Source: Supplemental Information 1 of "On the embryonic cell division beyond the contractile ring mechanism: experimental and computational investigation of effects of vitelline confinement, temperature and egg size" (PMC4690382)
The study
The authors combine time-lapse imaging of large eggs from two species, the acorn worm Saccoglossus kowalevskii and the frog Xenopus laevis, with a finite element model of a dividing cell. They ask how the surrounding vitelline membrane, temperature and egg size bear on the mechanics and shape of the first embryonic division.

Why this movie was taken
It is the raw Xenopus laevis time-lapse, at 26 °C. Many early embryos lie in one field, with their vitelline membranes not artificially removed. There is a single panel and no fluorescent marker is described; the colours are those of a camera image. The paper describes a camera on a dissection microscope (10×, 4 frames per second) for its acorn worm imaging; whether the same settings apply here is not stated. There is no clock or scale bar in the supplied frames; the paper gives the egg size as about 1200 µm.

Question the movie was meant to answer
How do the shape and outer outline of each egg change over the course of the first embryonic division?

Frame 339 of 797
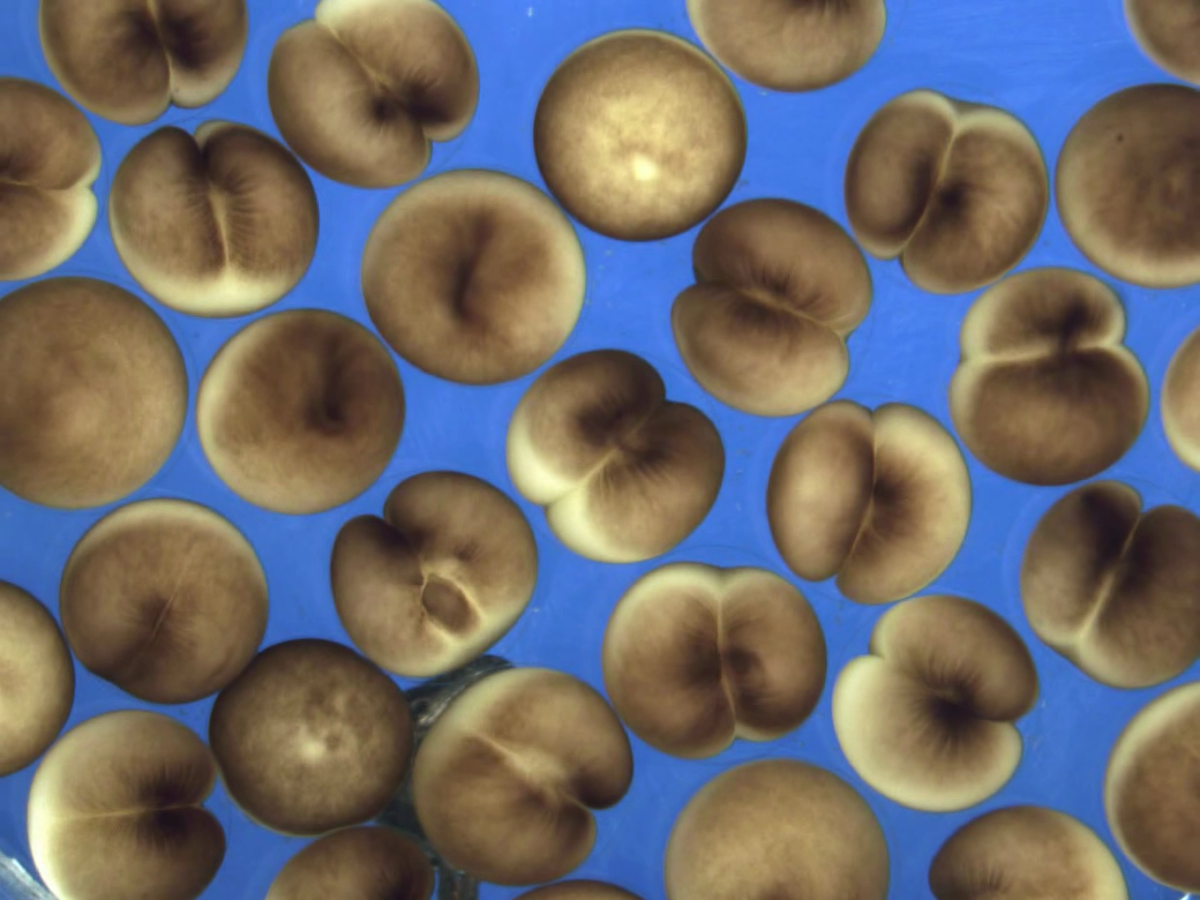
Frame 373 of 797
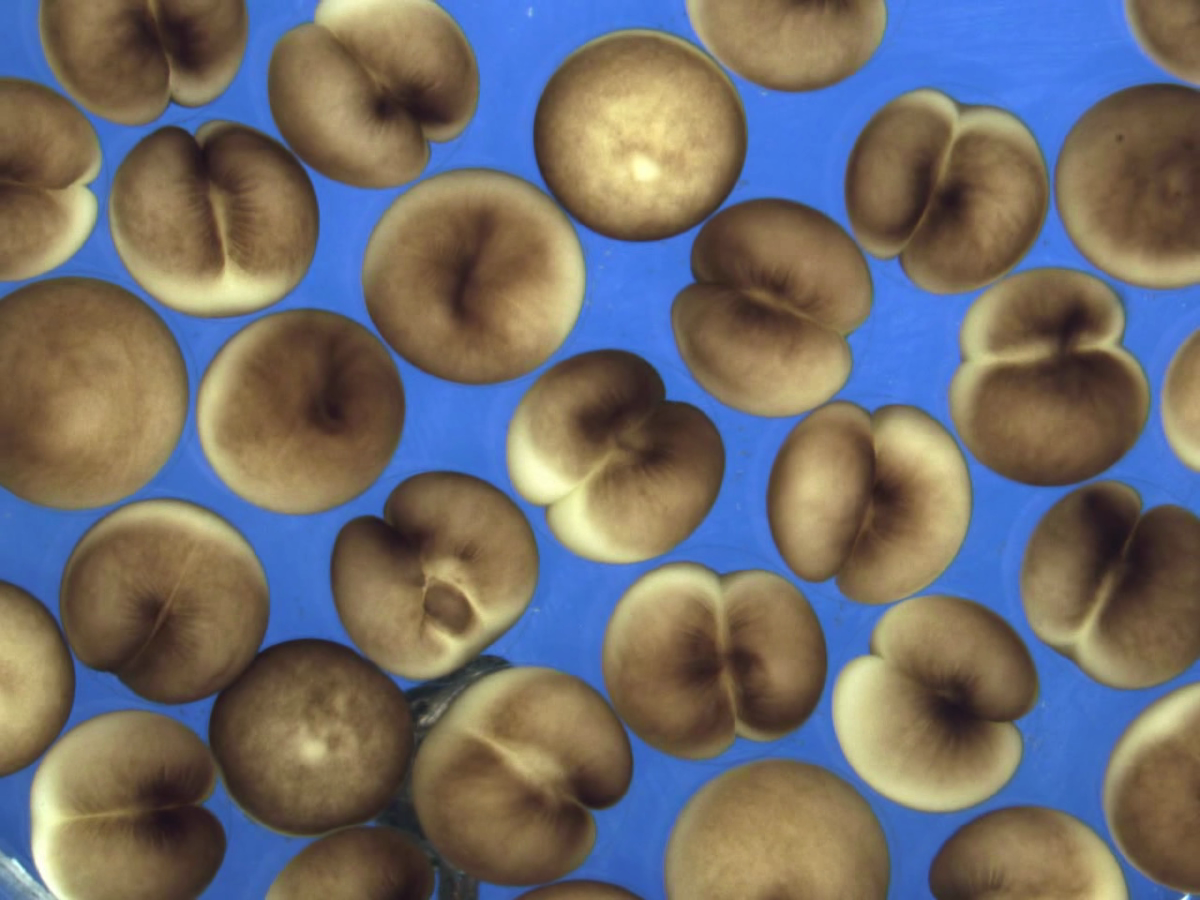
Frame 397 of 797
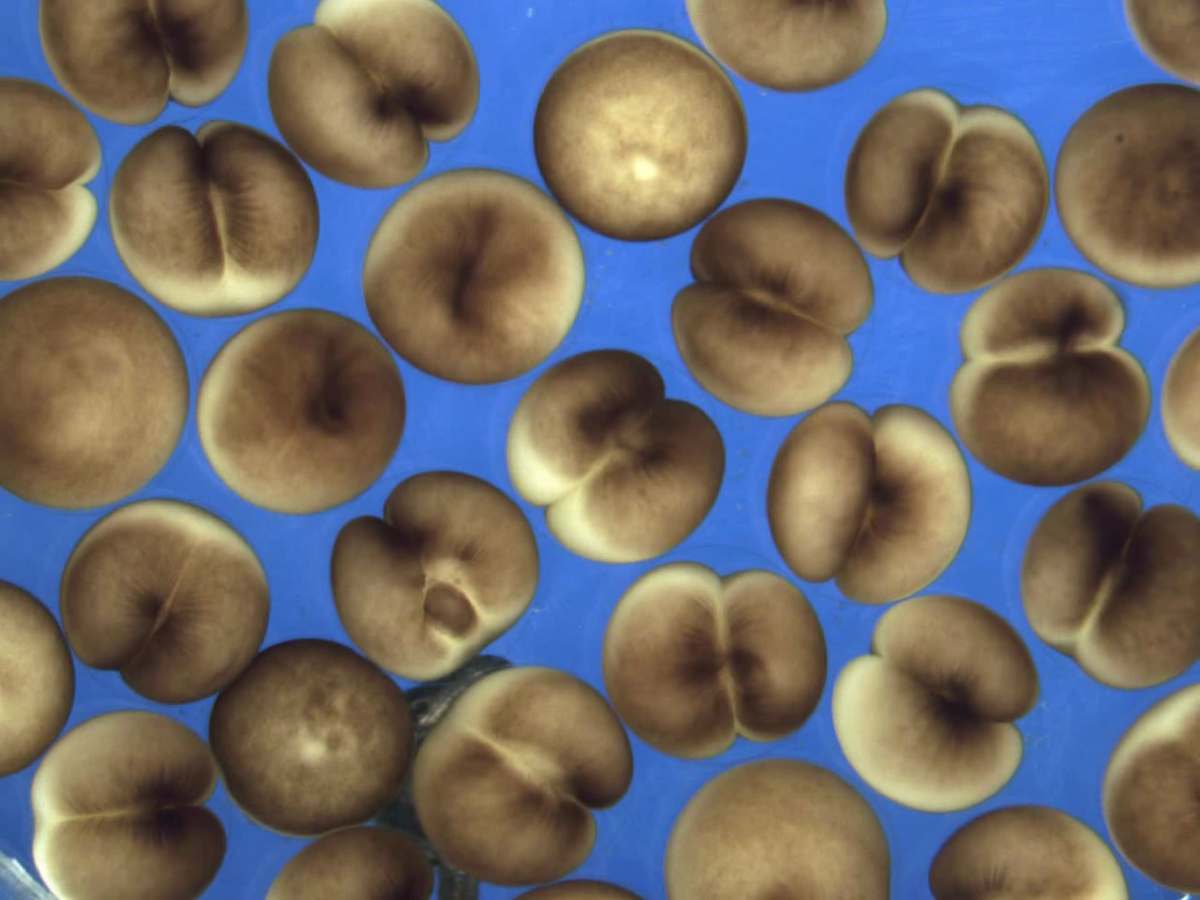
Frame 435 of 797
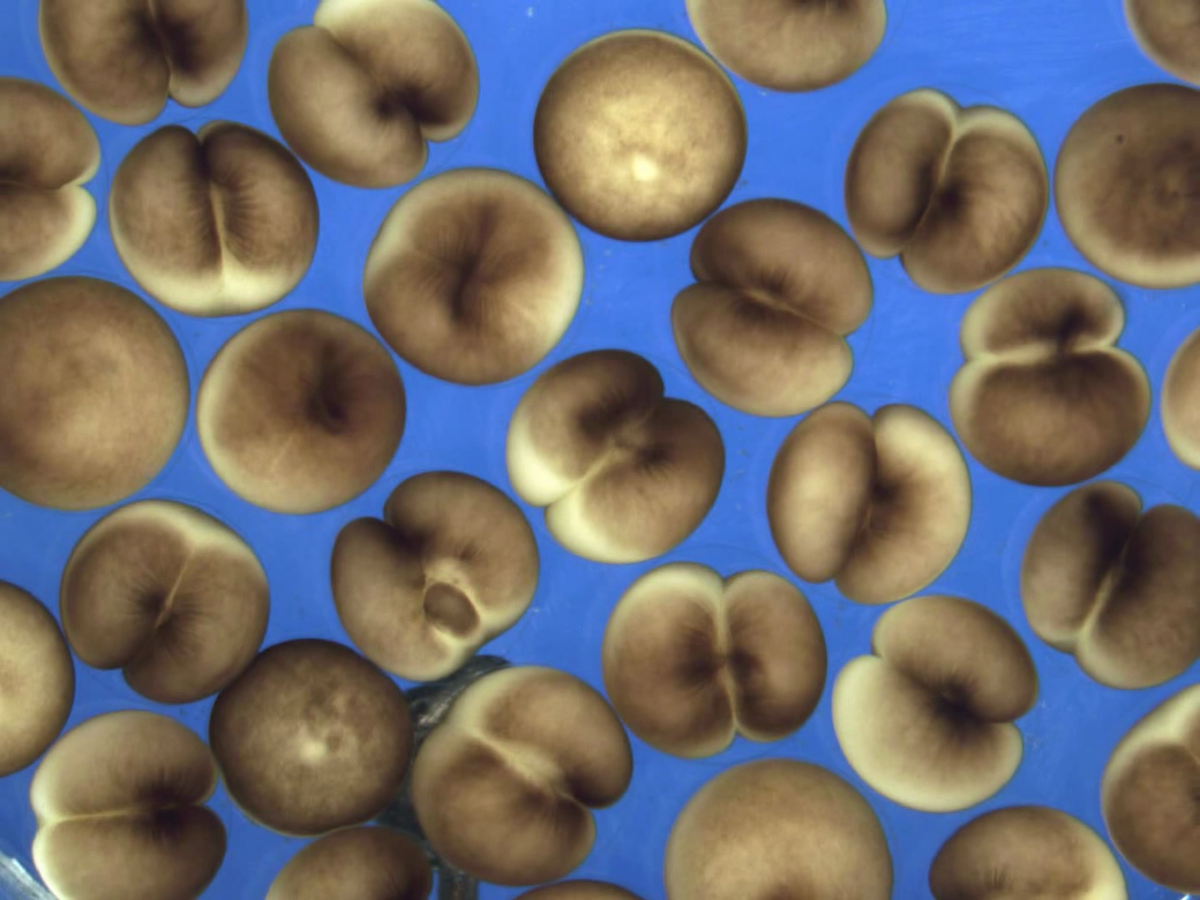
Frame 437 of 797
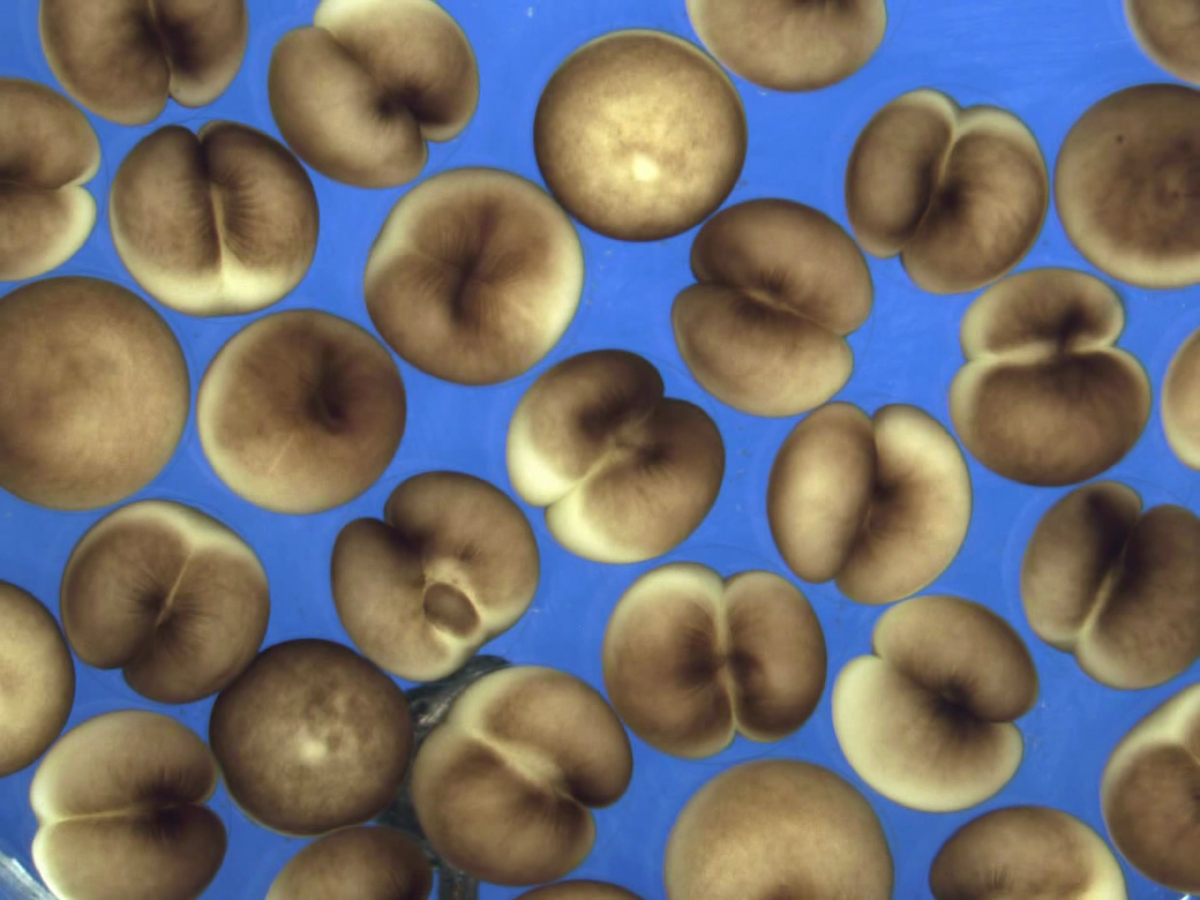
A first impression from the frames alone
Late eggs shrink in projection before any furrow can be seen. Seen: the notes measure about a 3% loss of diameter in the edge egg before its line appears. The close-ups suggest a second case: the streaked egg's free margin retreats slightly between about frames 187 and 433, while its outline there is still round. Established: Xenopus eggs change cortical tension and height with the cell cycle, and surface contraction waves accompany cycle transitions. Inference: a gravity-flattened egg may tighten its whole cortex and become taller before local furrow contraction. This would be a global mechanical step ahead of the local one, and would alter the starting shape assumed by a division model.

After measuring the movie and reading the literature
Some frog eggs swell and recoil before dividing
In this movie, three of the five late-dividing frog eggs that could be followed spread sideways by 1-4% and sprang back before their furrow line was visible, most likely an edge-on view of already known waves of relaxation and contraction that cross the egg surface.

What cannot be tested comes first: there is no side view, no tension measurement and no cell-cycle marker, so that an egg gets taller or stiffer here is inference. What can be tested is the outline and the surface brightness.

Three of five late-dividing eggs with a long enough record shrink in projection before their line is visible; two of five do not (falls of 0.39% and 0.21%). The edge egg loses 2.9% of its vertical diameter between frames 541 and 681, and its line is made out at about 745-769. The streaked egg loses about 1.5-2% along axes away from its notches between 187 and 345, with a line from about 397-433; its notch sectors are also already retreating, so it is a weaker case. The bottom egg loses 2.65%. Two of two mottled eggs do not shrink. An exposure step at frames 75-77 inflates radii by about 0.5% but comes earlier.

The first reader missed half of the event. All three eggs first swell, by 1.3-3.9%, and two then return to about their former size. Time-difference images show a bright ring followed by a dark ring running out to the margin. In the edge egg the bright ring nears the rim at frame 497 as growth is fastest (495), and the dark ring at 633, just before the fastest shrinkage (647). In the bottom egg the recoil travels round the rim over 144 frames and follows the local dark front (correlation 0.78). This looks like the relaxation-then-contraction surface waves of amphibian eggs.

Several measurements go against a simple link. The sector test fails in the streaked and edge eggs, the latter with almost no range in timing. In the undivided egg K3, which recoils 3.25% and never visibly furrows, front and recoil are correlated but the measured front comes later in most sectors. Eggs E and F carry dark fronts with no recoil above 1.2 px. Texture moves inward during growth as well as shrinkage of the edge egg. I therefore put the wave explanation at about 0.8.

The source paper, in the passages read, does not report this; its Xenopus figures and Table 4 treat the outline as fixed. PMC5636809 states the wave pair and its shape changes, and PMC4227238 the Xenopus pigment wave. The two acorn worm movies show no clear equivalent.

The event is real in these eggs and, as a kind, already known. Why only some eggs recoil visibly is open: the vitelline gap could not be measured.

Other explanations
1. Exposure or edge artefact (0.03): jump at 75-77 is real but earlier; mottled eggs do not shrink. 2. Sideways movement (0.02): separated arcs and whole diameters change together. 3. Early furrow contraction pulling in the margin (0.2 for part of the streaked egg, about 0 for the edge egg): notch sectors retreat early there and its sector test failed; K3 recoils without a furrow. 4. Near-simultaneous tightening of the whole cortex, as the reader proposed (0.1): allowed by the edge egg alone (margin half-decline 633-665), contradicted by the 144-frame delay round the bottom egg. 5. True volume change (0.05): not excluded without height. Rivals overlap and do not sum to one.

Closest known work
Nearest opened: PMC5636809 (passages), starfish oocyte waves. It says that in amphibian eggs SCWa is a relaxation wave at M-phase entry and SCWb a contraction wave at exit, that such waves cause large-scale shape changes, and that deformation grows when the jelly is removed. It cites Xenopus work including Rankin & Kirschner 1997 and Perez-Mongiovi 1998. Same: ordered relaxation and contraction with shape change. Differs: its measurements are in starfish. PMC4227238 (passages): the Xenopus pigment wave runs animal to vegetal and contraction reflects MPF inactivation; no outline sizes in the passages read. PMC3136431 opened, no match. PMC3758429 not in the open collection. The primary amphibian papers were seen only as references. Left as new: only per-egg outline sizes in this movie, and that recoil differs among eggs that show similar fronts.

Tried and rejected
Two-threshold edge tracking and circle fits; fitted centres drift in the clipped bottom egg, so mean radius was used. Dark-pigment centroid as pole marker: unreliable, not used. Texture flow: inward in both phases, does not settle the mechanics. Vitelline gap from unwrapped profiles: inconclusive. First Saccoglossus run gave no output, rerun coarser; its 0.6-0.7% peak-to-end falls may be peak-picking noise. Sector-by-sector front versus recoil timing: supports the wave in 2 of 4 eggs, fails in 2 of 4, and has the wrong order in K3. Time per frame for this movie is not stated, so times stay in frames.

